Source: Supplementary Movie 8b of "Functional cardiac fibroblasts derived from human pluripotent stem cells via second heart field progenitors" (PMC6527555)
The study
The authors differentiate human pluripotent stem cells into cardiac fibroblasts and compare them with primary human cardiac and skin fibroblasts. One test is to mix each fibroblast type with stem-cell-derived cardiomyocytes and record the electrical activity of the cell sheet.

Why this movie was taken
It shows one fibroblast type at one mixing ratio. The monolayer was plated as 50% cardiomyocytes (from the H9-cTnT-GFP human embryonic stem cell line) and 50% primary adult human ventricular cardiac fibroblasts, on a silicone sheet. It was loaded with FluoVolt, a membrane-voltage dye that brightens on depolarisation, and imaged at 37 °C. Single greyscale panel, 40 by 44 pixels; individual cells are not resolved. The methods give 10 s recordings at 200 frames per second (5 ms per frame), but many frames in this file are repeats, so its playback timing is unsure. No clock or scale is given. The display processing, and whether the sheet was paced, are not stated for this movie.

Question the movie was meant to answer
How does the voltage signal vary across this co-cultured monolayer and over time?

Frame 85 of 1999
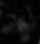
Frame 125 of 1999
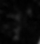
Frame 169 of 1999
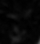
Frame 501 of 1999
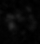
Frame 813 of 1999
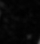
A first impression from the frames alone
Weak patch above the arc lights late in each arc cycle, often drifting back toward the site where the arc fires next. The notes have the arc starting afresh at its upper end, but a faint signal often occupies the tissue just above that site late in the preceding cycle. After the first arc activation the arc's upper end is lit at 58, the signal lies farther up at 85-125, and it is still faintly there at 169-172 before the arc restarts near 189. Later it is high at 501-514, lower at 571, and the arc's upper end fires near 625. It is high again at 913, lower at 970, very faint at 1027, and the arc fires near 1047. Similar faint patches appear near 742, 1141, 1369, 1540-1597 and 1768-1817, roughly once per arc cycle and about half a cycle after its start. Inference: this could be a weakly recruited, slowly conducting return limb of a small local circuit, or an entrance path from tissue beyond the upper edge. Either would give the arc a visible source other than a simple pacemaker. The signal is very dim and some links, such as 1597 to 1711, contain a dark interval, so a separate weak focus following the arc is also possible.

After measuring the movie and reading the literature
A dim heart-cell patch beside a beating arc
In one sheet of heart muscle cells mixed with fibroblasts, a dim patch that seemed to feed a neighbouring bright wave keeps a slightly faster beat of its own; its edge nearest the wave lit in only 4 of 10 patch beats, 3 of them at a fixed time before the wave, so a loose link remains possible but the wave does not need it.

Does a dim patch above the bright right-hand arc supply the arc's beat? The patch is real, but the arc does not need it. What cannot be tested here comes first: no pacing, cutting or cell map is available, so cause is open, and one measurement goes against calling the two wholly independent.

The patch shows clear voltage-like pulses, 13-21 grey levels high against about 3 in empty areas. Its top beats 10 times, every 208 frames on average. Its lower part, nearer the arc, lights only 4 times, 37-75 frames after a top beat. Those 4 are the 'drift' that the first reader saw.

The arc's upper end beats every 218 frames. The patch top sits at 0.3-0.4 of the arc's cycle in 6 of 8 cycles and then slides to 0.1; two points within the arc, as a control, keep a steady phase (R=0.99). The slide argues against one circuit holding both. In 5 of 9 arc beats the tissue in between falls to the level of empty areas beforehand. The arc's interval shows no change when the lower patch fires (-1.5 frames, range about -15 to +12; 3 of 8 intervals).

Against this, 3 of the 4 lower-patch beats lead the arc by 71-76 frames, tighter than chance (p 0.006-0.029), and before those 3 arc beats the signal never lapses. The fourth leads by 163. The lower patch and the arc may therefore be loosely coupled, in either direction, for the first half of the movie.

Other regions of this sheet also differ in mean interval, from 167 frames in the centre to 305 at the top edge. Similar fragmentation appeared in 1 of 4 other movies, 50% stem-cell-derived fibroblasts, and not in 3. Fibroblast gaps or local pacemaker cells could explain this, but neither was seen. The patch top's near-equal rate to an upper-left region leaves open that it is driven from there.

The paper names 'fibrillatory conduction' and shows one time-space line in Fig. 10b; its figure, legend and supplement text do not separate regions. Loss and recovery of synchrony across fibroblast links is known, as is resetting of stem-cell pacemakers.

One weak lead: when the lower patch fires (4 of 9 intervals), the top's next beat is about 22 frames late. It was noticed afterwards, p ranges from 0.008 to 0.12 with analysis choices, and 8% of shifted event trains match it. A longer full-rate recording with a stimulus near the patch would test both this and the loose link.

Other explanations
1. Loose or intermittent link between lower patch and arc, in either direction (patch helps trigger the arc, or time since the arc's beat gates the lower patch). FOR: 3 of 4 lower-patch beats at a fixed lead, signal unbroken before those 3 arc beats. AGAINST: fourth beat 163 frames ahead; arc interval unchanged; 5 of 9 arc beats after a dark interval. About 40%; compatible with the narrowed claim.
2. Re-entrant circuit that sustains the arc. FOR: as above, plus slow faint spread from top to lower patch in 4 of 10 beats. AGAINST: lower patch absent for most arc beats, top phase slides, no lasting core. About 5%.
3. Entrance path from beyond the upper edge that drives the arc every cycle. FOR: patch top lights before lower patch (4 of 4). AGAINST: 10 top beats at a different rate and 5 of 9 arc beats after dark. About 6%.
4. Patch top driven from the upper-left region. FOR: intervals 205.0 and 207.6, R=0.93 over 9 beats. AGAINST: connecting waves are visible in only some cycles and run leftwards in others; near-equal periods alone give a high R. About 25%, compatible with the narrowed claim.
5. The centre wave's faint edge feeds the arc (seen once, 593-625). AGAINST: centre-to-arc latency 4-148 frames, phase-locking 0.13 (band-pass values for the centre map). About 4% as a regular source.
6. Blur, scatter or display artefact. AGAINST: own timing, well above background. About 2%.

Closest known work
Source PMC6527555 (opened): disordered conduction in this condition; regions and rhythms not separated.
Nearest: PMC3123623 (opened at passages). Same: beating units joined by fibroblasts conduct slowly and lose and regain synchrony. Differs: single cells on a chip, not a sheet.
PMC12900431 (opened at passages): a stimulus shifts the next beat of hiPSC-cardiomyocyte spheroids; modulated parasystole. Differs: imposed stimuli, no fibroblast sheet.
PMC4452796 (opened at passages): rat cardiomyocyte sheets on silicone have more activation sites and instability. Differs: rat, calcium signal, fibroblasts not added.
PMC4736407 (opened at passages): adult mouse cardiac fibroblasts make stem-cell cardiomyocytes beat irregularly; no propagation block pattern. Differs: electrode array, no map.
PMC10480244 (opened at passages): human myofibroblasts lower the rate at which hiPSC-cardiomyocytes lose 1:1 capture. Differs: paced at 1 Hz.
PMC5081362 and PMC4637158: abstracts only.
Left as new: only the local detail in one movie, namely a faster patch whose lower edge lights in 4 of 10 beats, 3 of them at a fixed lead on the arc.

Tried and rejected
Rejected: patch as the required source of the arc (5 of 9 arc beats after a dark interval; top phase slides). Rejected: long-lived rotor near the patch (no lasting core). Rejected: centre wave as regular source (latency 4-148). Rejected: artefact. Not rejected: loose coupling of lower patch and arc (3 of 4). My first version called the 3 matching lags a coincidence, called them exactly 72 frames, and said a dark interval precedes most cycles including late beats with no lower-patch beat within about 160 frames; measured, the lags are 71-76, unlikely by chance, and the dark interval is in 5 of 9. Limits: every fourth frame, so timing is about 4 frames before interpolation; playback time per frame unsure; 9-10 cycles and 4 lower-patch beats; one movie; band-pass phase unreliable where tissue is silent; the dark-gap test would miss conduction too faint to see and could count blur from nearby tissue as signal.

